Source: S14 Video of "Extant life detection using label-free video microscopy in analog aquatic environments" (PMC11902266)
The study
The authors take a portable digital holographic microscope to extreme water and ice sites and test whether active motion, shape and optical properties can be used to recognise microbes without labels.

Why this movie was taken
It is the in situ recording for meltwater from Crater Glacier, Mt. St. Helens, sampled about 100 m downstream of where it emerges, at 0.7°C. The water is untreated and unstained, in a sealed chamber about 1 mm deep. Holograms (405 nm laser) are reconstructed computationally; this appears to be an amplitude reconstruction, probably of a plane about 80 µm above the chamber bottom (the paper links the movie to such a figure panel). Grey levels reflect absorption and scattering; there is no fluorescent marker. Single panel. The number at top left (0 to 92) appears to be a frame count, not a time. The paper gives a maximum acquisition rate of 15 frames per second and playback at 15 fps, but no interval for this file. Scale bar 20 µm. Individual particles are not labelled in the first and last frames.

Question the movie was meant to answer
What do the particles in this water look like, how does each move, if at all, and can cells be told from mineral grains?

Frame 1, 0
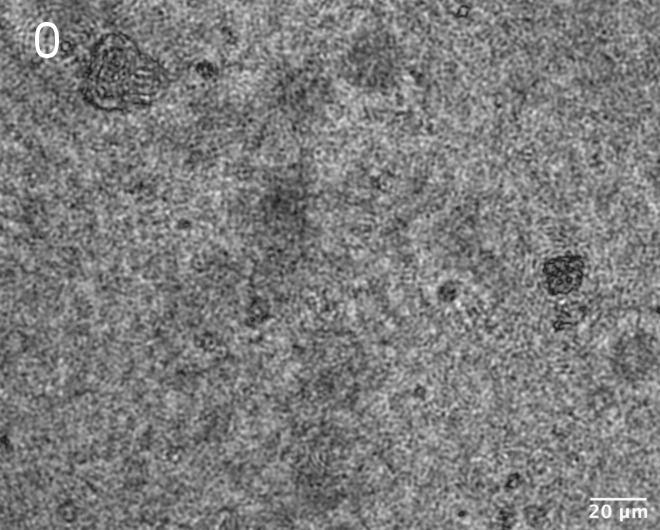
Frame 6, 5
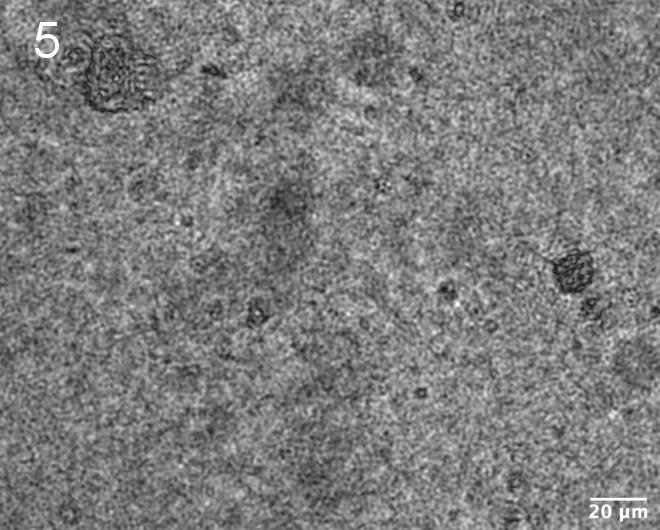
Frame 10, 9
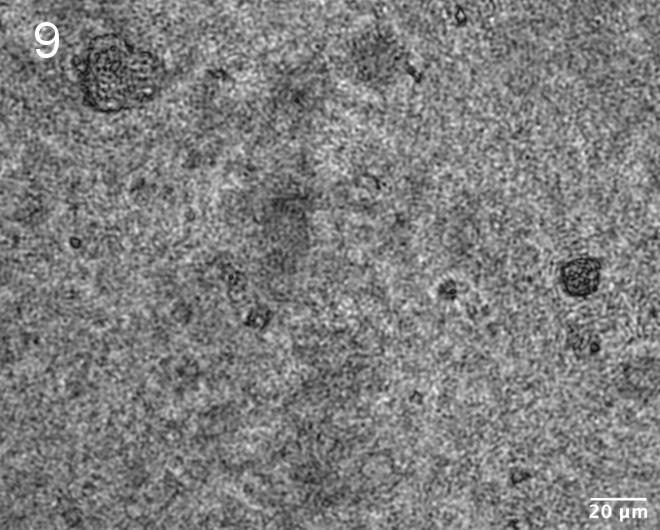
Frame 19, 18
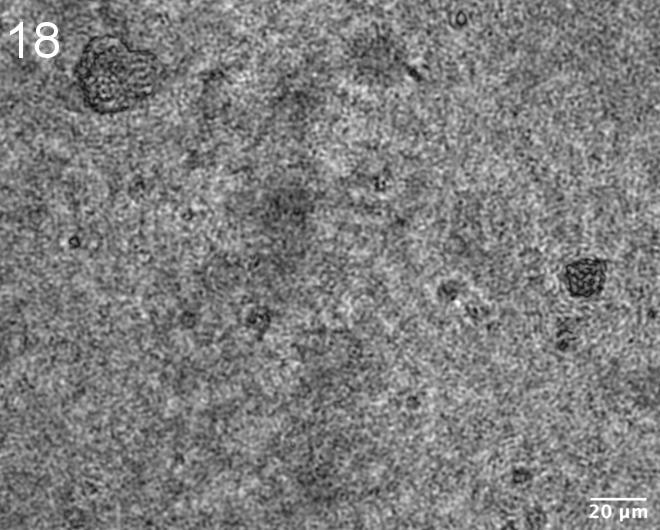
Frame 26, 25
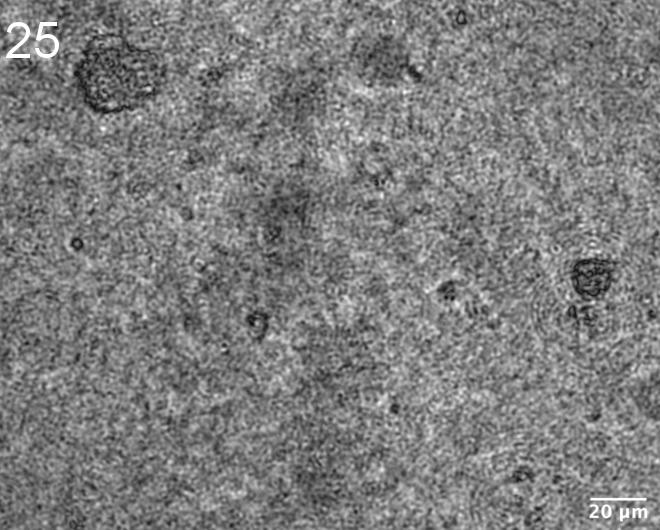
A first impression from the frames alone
The circle's centre stays fixed while objects 10–30 µm away drift. Seen: at matching parts of the two laps (frames 1 and 24, 8 and 32, 19 and 39) the companion returns to within about 2 µm, while the dark body drifts about 15 µm and the particle below it about 11 µm the same way (frames 26–39). Established: a free swimmer is carried by the water around it, so its circle should drift too. Inference: either the companion is anchored (by flagellum, stalk or filament to something unseen) and rotating, or it lies in still water at another depth, or the dark body propels itself. A tethered rotor would be a different life sign from free swimming.

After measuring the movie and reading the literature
Circling glacier speck holds its place, anchor unproven
In one movie of glacier meltwater, one small dark object goes nearly twice round the same 8-micrometre circle while a large grain-like body beside it drifts 15 micrometres, but because some other specks also stay put, the circle does not show that the object is tied down.

The test that would decide between an anchor and free circling, drift at the companion's own depth, could not be run. The file is one amplitude plane, and refocusing it was inconclusive. The reader's inference therefore stays open.

The movement itself is real, for one object in one segment. A small dark object below the large angular body runs round a circle of about 8.4 µm radius, 1.87 turns in frames 1-39 without reversing. An automatic linker found the same circle, the only one among 22 tracks. At the reader's three matching points it returns within 1 µm. At one of my two extra points it misses by 2.7 µm, because part of the second lap is tighter. The body moves 15.3 µm, and the circle does not close in the body's frame.

The reader compared the circle only with two objects that move, and those do not share a speed. Of 12 other tracked objects, 8 moved 3.1 µm or less, mostly over frames 12-39, when the body moved about 8 µm. That favours a swimmer circling in slow water. Against it, within 60 µm of the circle only 2 of 5 objects are still, and still objects may be stuck. The circle's centre shifts 1-2 µm in a direction shared by only 2 of the 8 slow objects.

The anchored reading survives at lower odds. A turn-aligned average shows fainter structure inside the circle that turns with the spot. It may be part of a curved cell, an out-of-focus flagellate, or interference. No attachment point is visible. Attached flagellates that circle (PMC12423646) and bacteria circling near surfaces (PMC4438609) are both known.

Two traps matter. Large steps of companion and body coincide with loss of similarity far away. Using that as a clock makes the rotation steadier, though not perfectly even, so frames are probably unevenly spaced and apparent bursts should not be read as behaviour. The picture also changes abruptly between frames 39 and 40, so the circle cannot be followed further.

In the source, Fig 8 shows no track. Fig 9C, whose caption mentions both orange sludge and glacier discharge, plots several overlapping laps at a smaller radius beside a corkscrew; Fig 10C shows another corkscrew. The passages read do not discuss circling. Three other movies gave no convincing second case. What remains is one measured circling object whose freedom or attachment is undecided.

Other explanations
1) Anchored rotor (stalk, flagellum or filament on something unseen), about 22%. For: 4 of 5 matched pairs close within 1 µm; 3 of 5 objects within 60 µm drift while it does not; a turn-aligned average shows weaker structure inside the circle and ahead of the spot that turns with it, seen in odd and even frames and against shuffled phases. Circling by attached flagellates is described in PMC12423646. Against: no stationary anchor stands out in the time average; radius falls to 6.6 µm in part of lap two, and the centre shifts 1-2 µm. The inner structure may be an out-of-focus part of a curved cell or interference.
2) Helical swimmer seen along its axis, about 14%. For: corkscrews in Fig 9C and 10C; shrinking radius. Against: depth travel should defocus it, yet the spot is detectable in 39 of 39 frames.
3) A larger body spinning in place with one dark spot, about 7%. For: turning inner structure. Against: no outline resolved; variable radius.
4) Passive particle in an eddy or in the body's current, about 5%. For: companion and body step sizes correlate (0.57). Against: that correlation is shared with the far field; the circle does not follow the body; P653 does not circulate.
5) Artefact (noise linking, stage shift, repeated frames), about 2%. Against: automatic re-detection, static particles, no duplicate frames (maximum adjacent correlation 0.86).
Self-propulsion of the dark body is neither shown nor excluded; its progress fits the far-field clock (R2 0.991), as steady drift would.

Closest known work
Nearest opened: PMC11902266 (source), Fig 9C: a repeated near-fixed circle labelled glacier discharge, not discussed in the passages read. Left as new: only the measurement of one such circle in S14 against 12 other tracked objects, and the warnings on frame timing and the splice.
PMC12423646 (opened): some flagellates attach by one flagellum and make circular movements; same as the anchored reading, but no flagellum or anchor is resolved here.
PMC4438609 (opened): bacteria near surfaces generically swim in circles; same path shape, but a wall is required and none is shown here.
PMC4728210 (not opened, abstract): holographic motility in Greenland sea ice; similar method.
PMC5680276 (not opened, abstract): head-tethered sperm rotate around the tether; same geometry, different cell.

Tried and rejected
Uniform flow across the plane: rejected (12 objects move 0 to 15 µm, over unequal windows). Circle tied to the dark body: rejected. Visible stationary anchor: none distinguishable. Depth by amplitude refocusing: inconclusive. Following the companion past frame 39: impossible across the splice; a nearby speck at (612,363) in frames 40-93 is almost still, identity unknown. A template track at (421,393) lost its target and is not counted. µm/s: abandoned. S15 'circle' of 1.6 µm radius: probably jitter, not inspected. Withdrawn from my first version: that both laps coincide within 1 µm everywhere (pair 4/26 does not), and that slow particles moved 3 µm 'while the body moves 15' (over the same frames 12-39 it moves about 8).

